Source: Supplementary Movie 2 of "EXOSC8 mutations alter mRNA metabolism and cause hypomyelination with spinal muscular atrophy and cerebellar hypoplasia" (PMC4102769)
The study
The authors study families carrying homozygous missense mutations in EXOSC8, which encodes a core component of the exosome, a multi-protein complex that degrades AU-rich messenger RNAs. They also lower EXOSC8 in human cells and its counterparts in yeast and zebrafish, and examine what changes.

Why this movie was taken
It is part of the zebrafish tests of swimming and touch-evoked escape. It shows a group of embryos at 48 h post fertilization (hpf) that had been injected with an antisense morpholino against exosc8 (10–12 ng in the methods); a companion movie shows un-injected controls of the same age. The view is a single greyscale panel with black bars at the sides, several embryos in one field, and no fluorescent marker visible. The embryos are touched during the test. The strain used for this movie, which of the two exosc8 morpholinos was injected, the frame interval and the scale are not stated, and the two frames checked show no clock or scale bar.

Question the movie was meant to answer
How do exosc8 morpholino-injected embryos move, on their own and when touched, and do embryos in the group differ from one another?

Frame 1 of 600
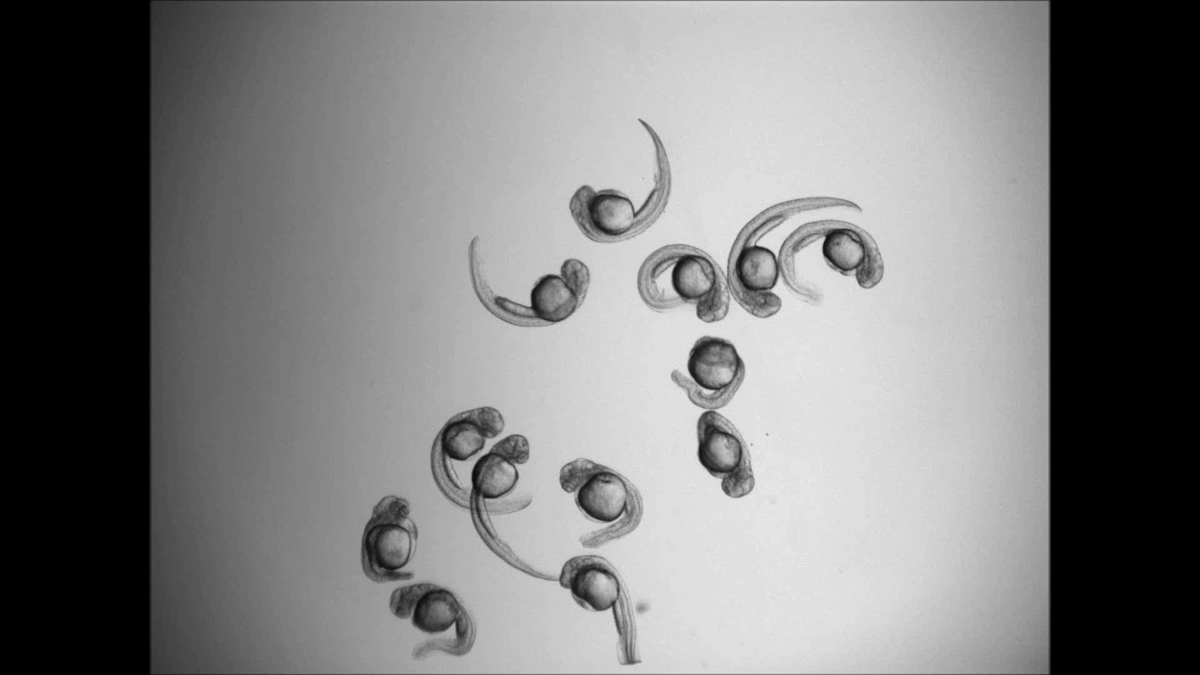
These are 13 zebrafish embryos out of their chorions, each with a head, a yolk that still feeds it, and a trunk and tail of segmented muscle. In a normal embryo at 48 hpf, touch excites Rohon-Beard or trigeminal sensory neurons. Hindbrain neurons such as the Mauthner cell and spinal interneurons then drive motor neurons, so the muscle bends the body sharply and alternating strokes carry it away. The morpholino lowers Exosc8, a core exosome subunit, which probably leaves AU-rich mRNAs in excess. Touch will test whether the circuit and muscle that formed can still produce an escape.

Before any movement can be judged, the group already shows disturbed, uneven body development. The un-injected controls of the companion movie are nearly straight, with a slender tail and a yolk drawn out behind into an extension, but here most trunks arc around a round yolk. Some keep a long, tapering tail, whereas others, such as the one wrapped tightly around its yolk, have a short, kinked axis. Heads look small. The eyes are pale, but so are the controls' eyes, so paleness is no sign of knockdown. Uneven morpholino dose probably contributes to the variation, and off-target toxicity is possible. One frame cannot separate fixed curvature from active bending, nor show paralysis.

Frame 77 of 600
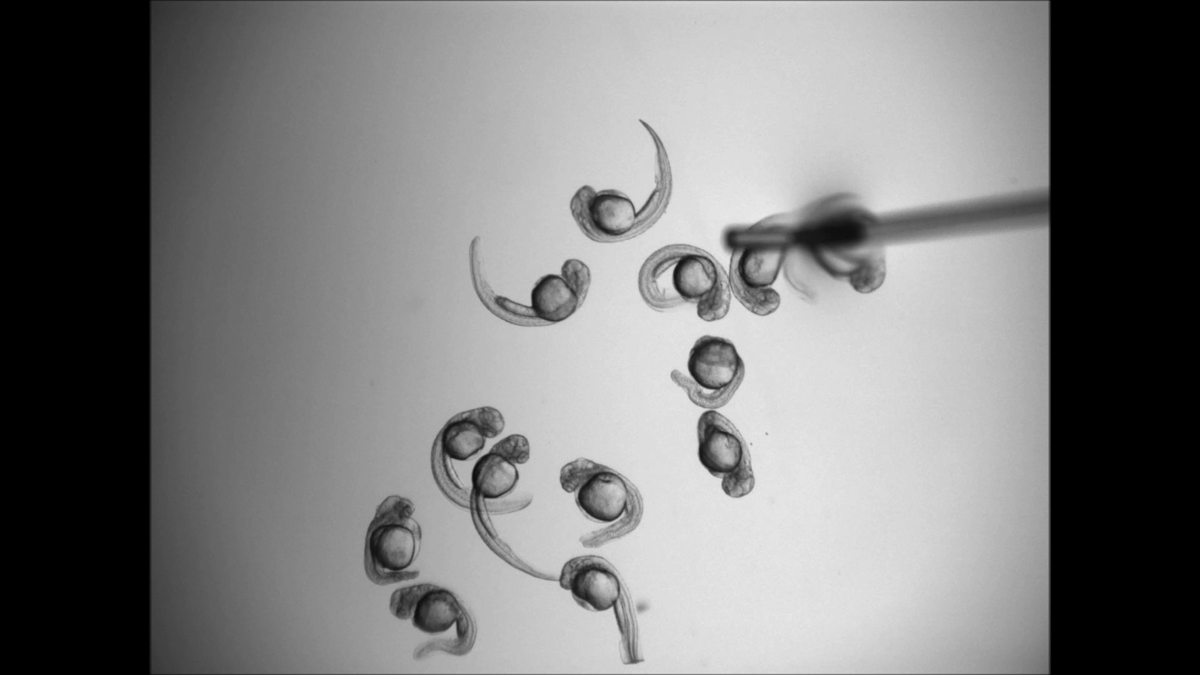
One short-bodied embryo contracts on its own before the probe appears, while the rest stay still. It pulls its tail up under the yolk at the very start, holds it there, lets it swing out again by about frame 13 and settles by frame 23, and its close neighbour does not stir. Nothing has touched it, so this is probably a spontaneous coil driven by the spinal circuit, showing that motor neurons and muscle work in at least one short-bodied animal. In wild-type fish spontaneous coiling is an early behaviour, and touch-evoked swimming appears around 27 hpf as it subsides (PMC8492062), so its presence here could mean delay. The other trunks keep the same arc, including the short, kinked one, so their curvature looks like a fixed body shape rather than a bend caught mid-contraction. Their stillness says little, because undisturbed embryos often rest.

The probe now lies over the trunk and yolk region of the neighbouring long-tailed pair, yet their heads remain where they were. A normal escape would usually carry an embryo several body lengths away. Contact is uncertain because the probe is out of focus and hides part of both bodies. Failure to respond, if confirmed, could lie in skin sensory neurons, hindbrain or spinal circuits, motor axons or muscle.

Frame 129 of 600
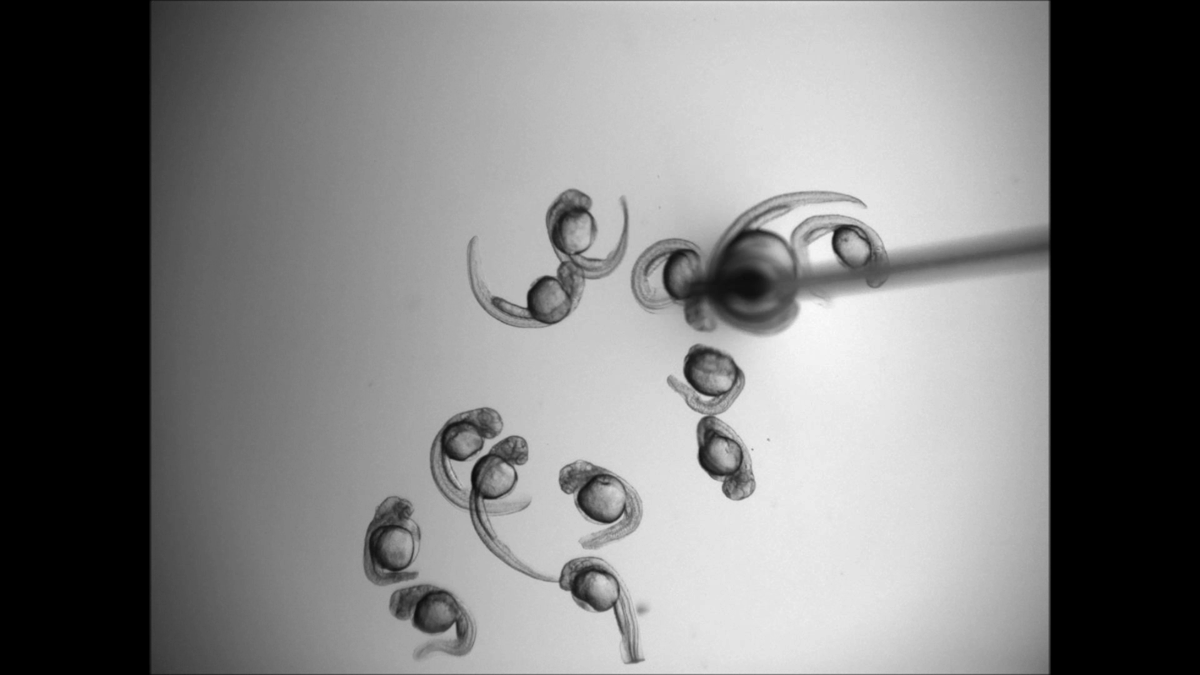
The upper long-tailed embryo gives the first clear touch response: it bends repeatedly but does not swim away. The probe tip rests on its trunk beside the yolk, and a few frames later the embryo turns and moves about one yolk diameter with the tip, until it lies against its neighbour's head. That first displacement may be a push. The probe then withdraws, and with nothing touching it the tail sweeps open behind the body and curls back beside the yolk. A limp body would not open and curl again by itself, so this is probably muscle contraction, with touch recruiting skin sensory neurons, spinal circuits and motor neurons. In this embryo the arc is therefore not wholly fixed. A roll could foreshorten the tail and exaggerate the bends.

Propulsion still fails: a normal escape follows the first bend with alternating strokes that carry the body off. Weak muscle, faulty spinal rhythm or the curved axis itself could each cause this.

The long-tailed pair approached earlier keep their places and arcs as the probe shaft crosses their tails, so they have not escaped. The neighbour that was bumped hardly moves, and the distant embryos stay still.

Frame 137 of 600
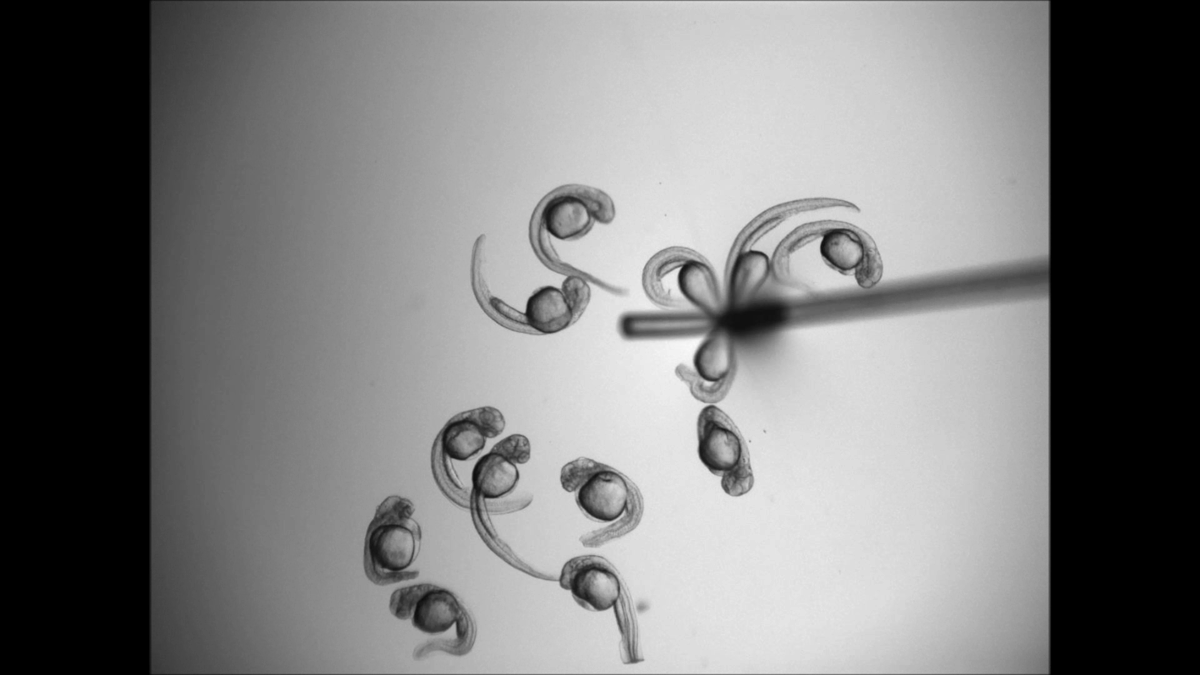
The upper long-tailed embryo keeps bending its own body: its tail, curled beside the yolk before, swings outward and straightens, and its head end turns so that trunk and tail form a shallow S. The probe is off this embryo, and neighbours nearer the moving probe keep their arcs, so a direct push is unlikely and water flow alone a poor explanation. Passive recoil could add to the straightening, but not easily to the continuing turn. This strengthens the case for working motor neurons and muscle, and the shallow S hints at some bending toward the other side. The embryo still stays beside its neighbour, so this is bending without effective swimming.

The short, kinked embryo has the probe over it yet keeps its bent tail and its place, as do the curled embryo and the long-tailed pair. The teardrop yolks are optical distortion at the water surface, not squeezed tissue. Motor ability therefore seems to differ within the group, perhaps with morpholino dose, although contact remains uncertain.

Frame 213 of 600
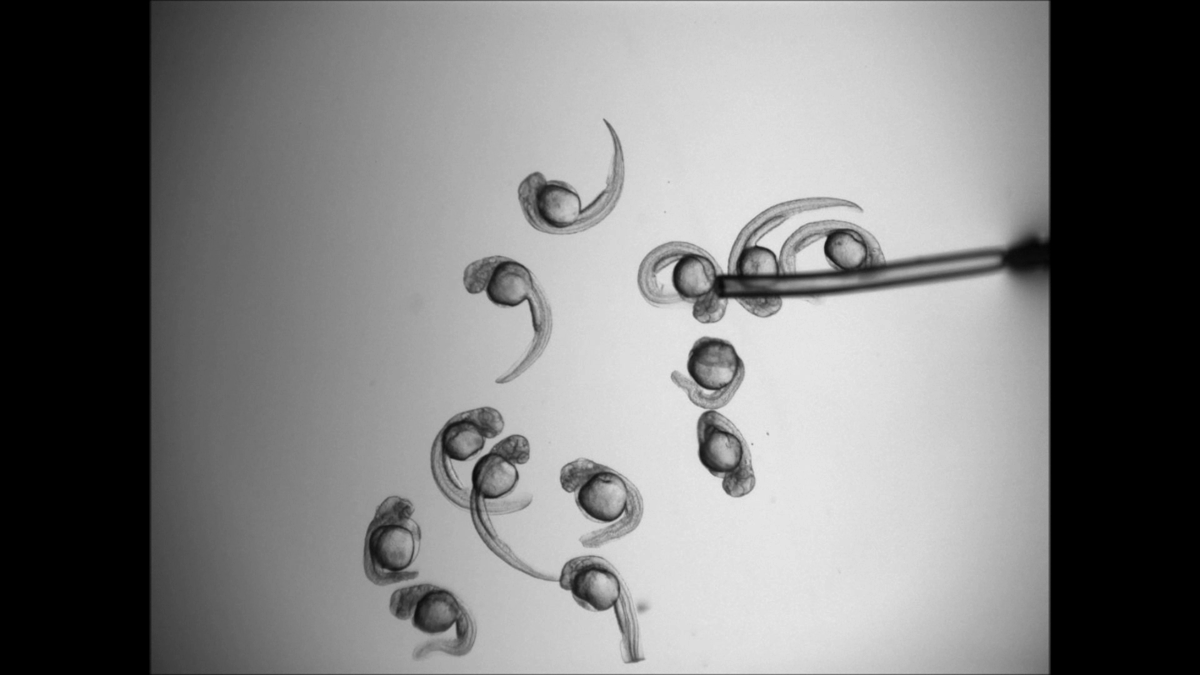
Two long-tailed embryos make long bouts of body bending, yet both turn on the spot instead of swimming away. The upper one, with the probe clear of it, continues the turn it had begun until it has come nearly full circle, its tail sweeping round behind it, and then rests in its usual open arc (frames 137–157). Sustained turning off the probe needs repeated muscle contraction.

Its neighbour gives an equally strong response. The probe tip presses beside its yolk and head and pushes it slightly. As the probe withdraws, the embryo straightens, folds its tail tightly to its yolk, opens, folds and opens again before it rests with its head turned (frames 175–191). Touch has therefore probably recruited sensory neurons, spinal circuits, motor neurons and muscle. Most of these bends close toward the same, already concave side, with only a slight reverse curve at the tail tip, so they resemble repeated coils more than alternating strokes. A one-sided rhythm, weak muscle or the curved axis itself could each turn effort into rotation, and it ends only about a yolk diameter away.

The curled embryo, long-tailed pair and short, kinked embryo keep their shapes as the probe passes over them, although contact with them remains uncertain.

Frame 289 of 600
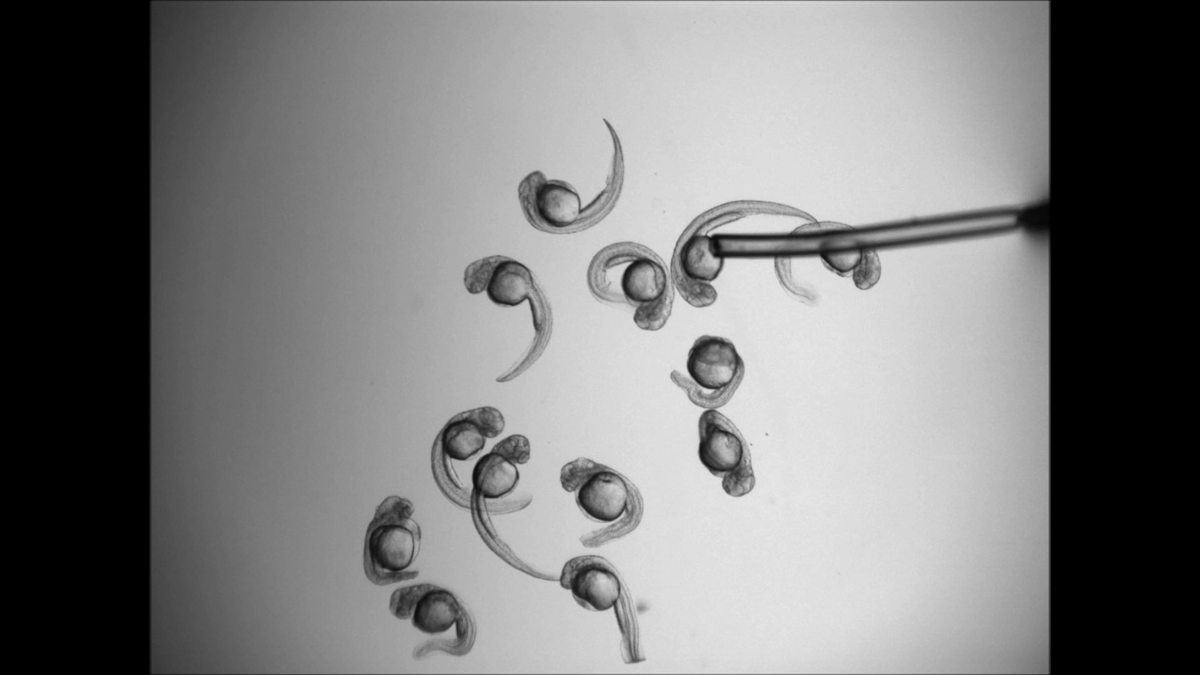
The curled embryo now answers a touch, while the long-tailed pair are at first only pushed. With the probe tip at its head, the curled embryo winds its tail tightly around the yolk, partly opens, tightens again, and then reopens with the tip moving off (frames 221–233), ending in much the same place. Two rounds of tightening and release, the last with the probe leaving, suggest contraction recruited by head touch, though rolling onto its back would foreshorten the tail in the same way. It is later shifted aside by its neighbour, still curled.

Contact with one of the pair is also clear: the tip presses against its yolk and moves it about one yolk diameter, and it travels with the probe while its tail keeps nearly the same arc. The other member tilts under the probe without a clear bend. This looks like passive carriage so far. Pressure on the yolk may be a weaker trigger than a head or tail touch, because in the companion movie an un-injected embryo also lets its yolk be nudged for many frames before it flees. The block, if there is one, could lie in skin sensory neurons, central circuits, motor axons or muscle.

The two earlier responders now rest in unchanged postures, so their bending was episodic.

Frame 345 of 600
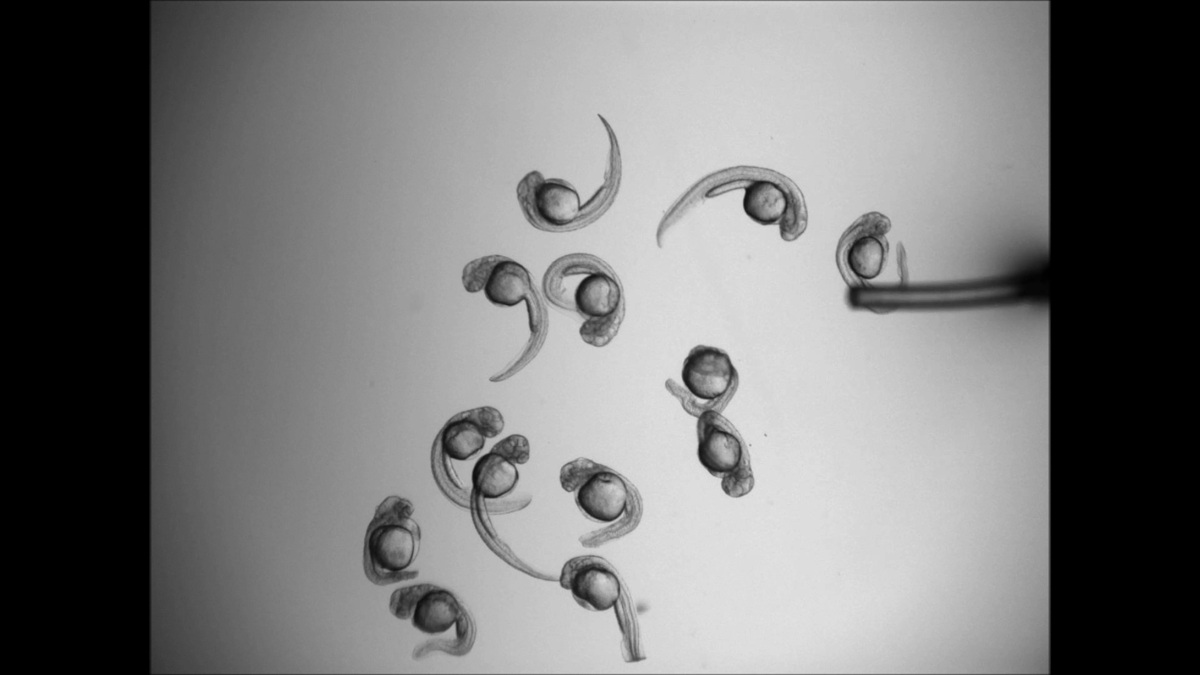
The long-tailed embryo that had been carried by the probe now makes the longest bout of bending so far. It starts near the tip, where pushing may contribute, but the probe then withdraws well clear and the embryo goes on: it straightens, turns right round, winds tightly around its yolk, opens, and winds again before it reopens into a broad arc and rests (frames 297–329). Several coils and releases off the probe require active contraction, so motor neurons and muscle work, and touch probably recruited them. Yet after a full turn it ends only about two yolk diameters away. In normal development, strong one-sided coils precede touch-evoked swimming (PMC8492062), so this may reflect a delayed or impaired circuit, although weak muscle or axial curvature could also convert effort into turning.

Its partner is bumped by the coiling embryo and turns. The probe then presses on its yolk, and it reverses heading while its tail folds toward the yolk and opens again. A bend is possible, but the tip is moving with it, so pushing could explain most of this. The curled embryo, nudged aside, keeps its coil, and the unprobed embryos rest, so responsiveness still differs across the group.

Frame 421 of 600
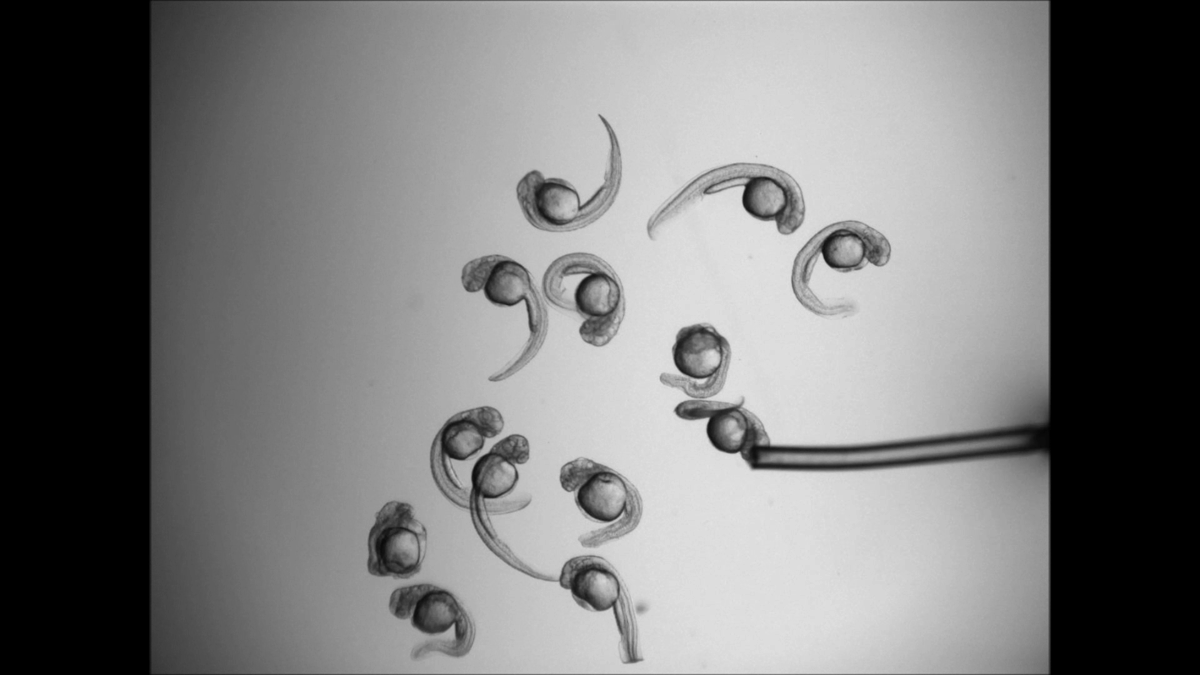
Touch still fails to drive swimming, though one touched embryo clearly bends by itself. The hooked partner last under the probe opens its arc as the probe lifts, then, with nothing near it, folds its tail sharply back toward the yolk and opens once more before resting (frames 347–357). Simple release would not refold the tail, so this is probably active contraction.

The short, kinked embryo now has clear contact against its yolk and trunk, yet keeps its posture. Only when the probe moves toward its head does it rotate slightly, probably pushed. Its neighbour, whose tail has been hidden beneath it, is touched at the head: its body turns and its tail folds out sideways. Head touch may have recruited trigeminal and hindbrain neurons into a bend, but a push that rolls the body would look similar at this point.

Far from the probe, another short embryo abruptly pulls its tail under the yolk within a few frames, while its close neighbour stays still. The same animal did this before the probe first appeared, so it is probably spontaneous coiling. Short-bodied embryos can therefore retain muscle activity, which makes complete paralysis of this class less likely. The other embryos rest.

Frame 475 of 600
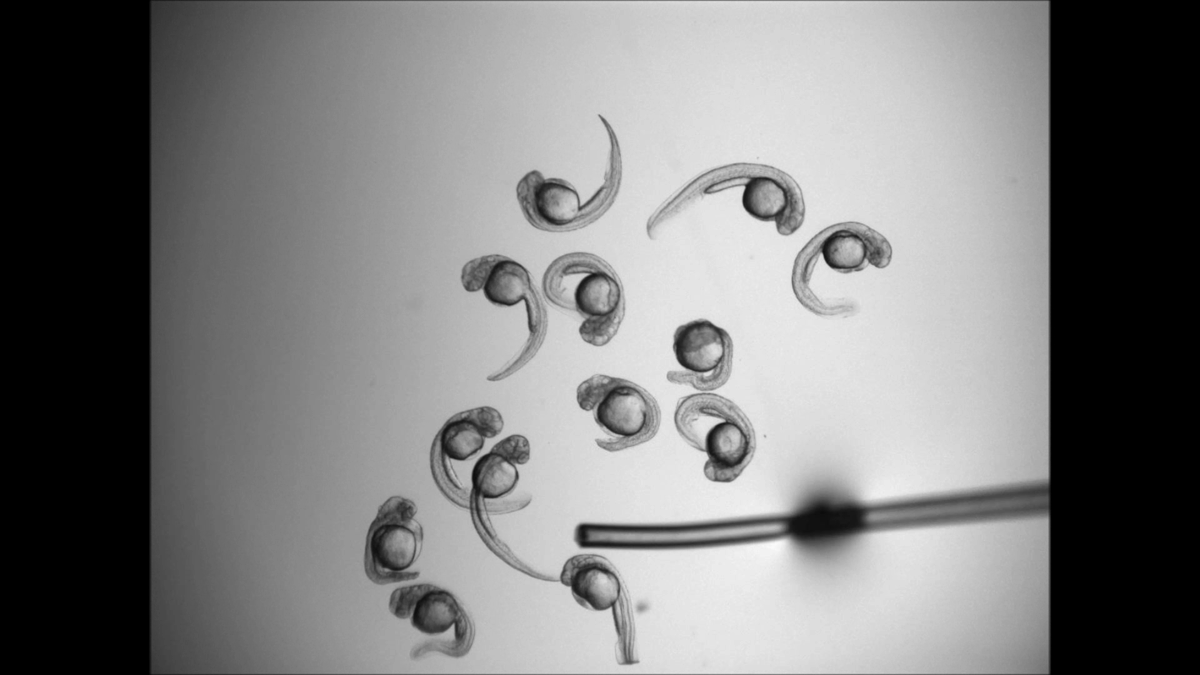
The embryo last touched at the head squirms by itself, so its response was not just a push. Its tail curls toward the yolk, opens, and then folds tightly against the body while the probe moves away. It reopens into a broad arc and rests, staying still even when the probe shaft later crosses its head (frames 421–439). Folding and opening off the probe points to active contraction, with head touch probably recruiting trigeminal and hindbrain neurons. Its tail proves fairly long, and it still does not leave its place.

Touch displaces a short-bodied embryo without triggering an escape. The probe presses along its yolk, trunk and tail and the embryo travels with it, ending nearly two yolk diameters away with the same heading. Its tail tucks more tightly under the yolk during the ride and begins to open again once the probe leaves. A weak contraction may be mixed with this passive carriage, but a roll would look similar. No swimming strokes follow.

The distant short embryo brings its tail gradually back into view and settles while its close neighbour stays still. A fast pull followed by slow release fits the relaxation of a spontaneous coil. The other long-tailed embryos rest.

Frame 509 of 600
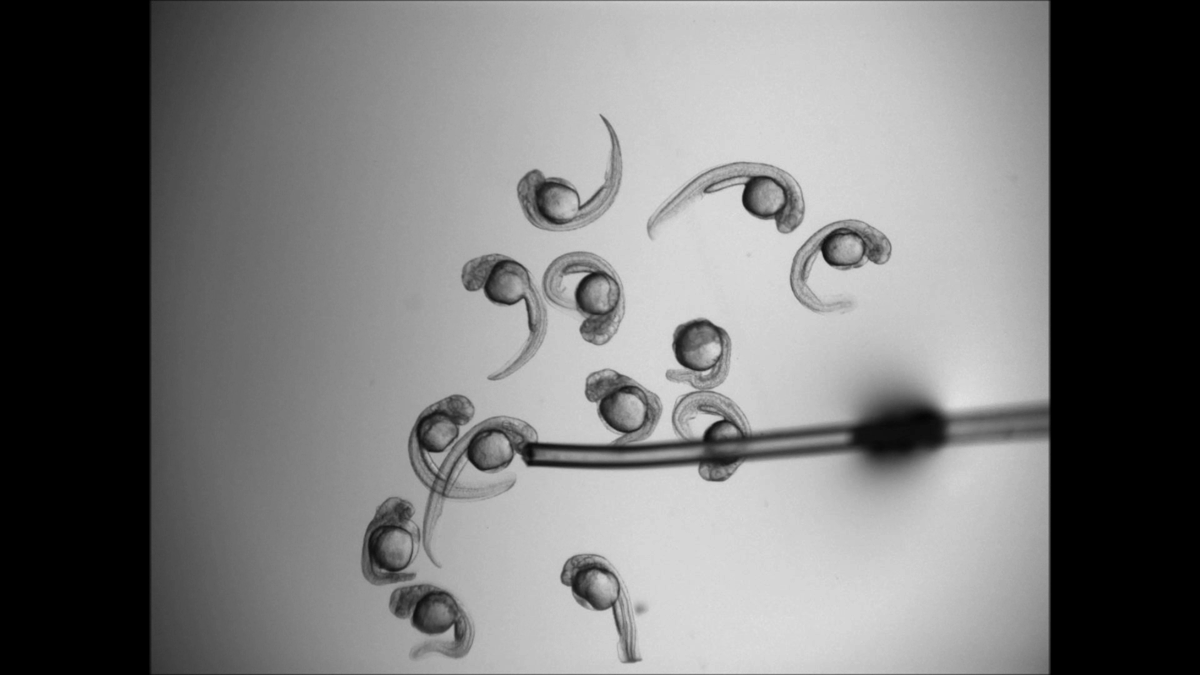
Touch eventually makes one of the two overlapping long-tailed embryos bend, but it does not escape. It shows no obvious response while the probe tip passes near its head and crosses its trunk. As the tip then moves from its yolk to its head, the embryo shifts and throws its body into an S, and in the next step its tail sweeps across to the other side while its head turns (frames 503–507). The tail tip travels more than two yolk diameters while the probe tip barely moves and draws slightly back, so a pushed rotation cannot easily account for it. Active contraction is the better reading, with touch-sensitive neurons in the head or trunk recruiting motor neurons and muscle. The S-shape shows that this animal can also bend against its usual arc, yet a single sweep only turns it.

Its overlapping neighbour is displaced without changing shape, probably by being bumped. The curled embryo keeps its coil. The probe shaft repeatedly crosses the head region of the embryo touched there before, and it stays arched, although real contact is uncertain; its teardrop yolk is again surface distortion. A nearby short-bodied embryo turns slightly, perhaps nudged or rolled. The untouched embryos rest.

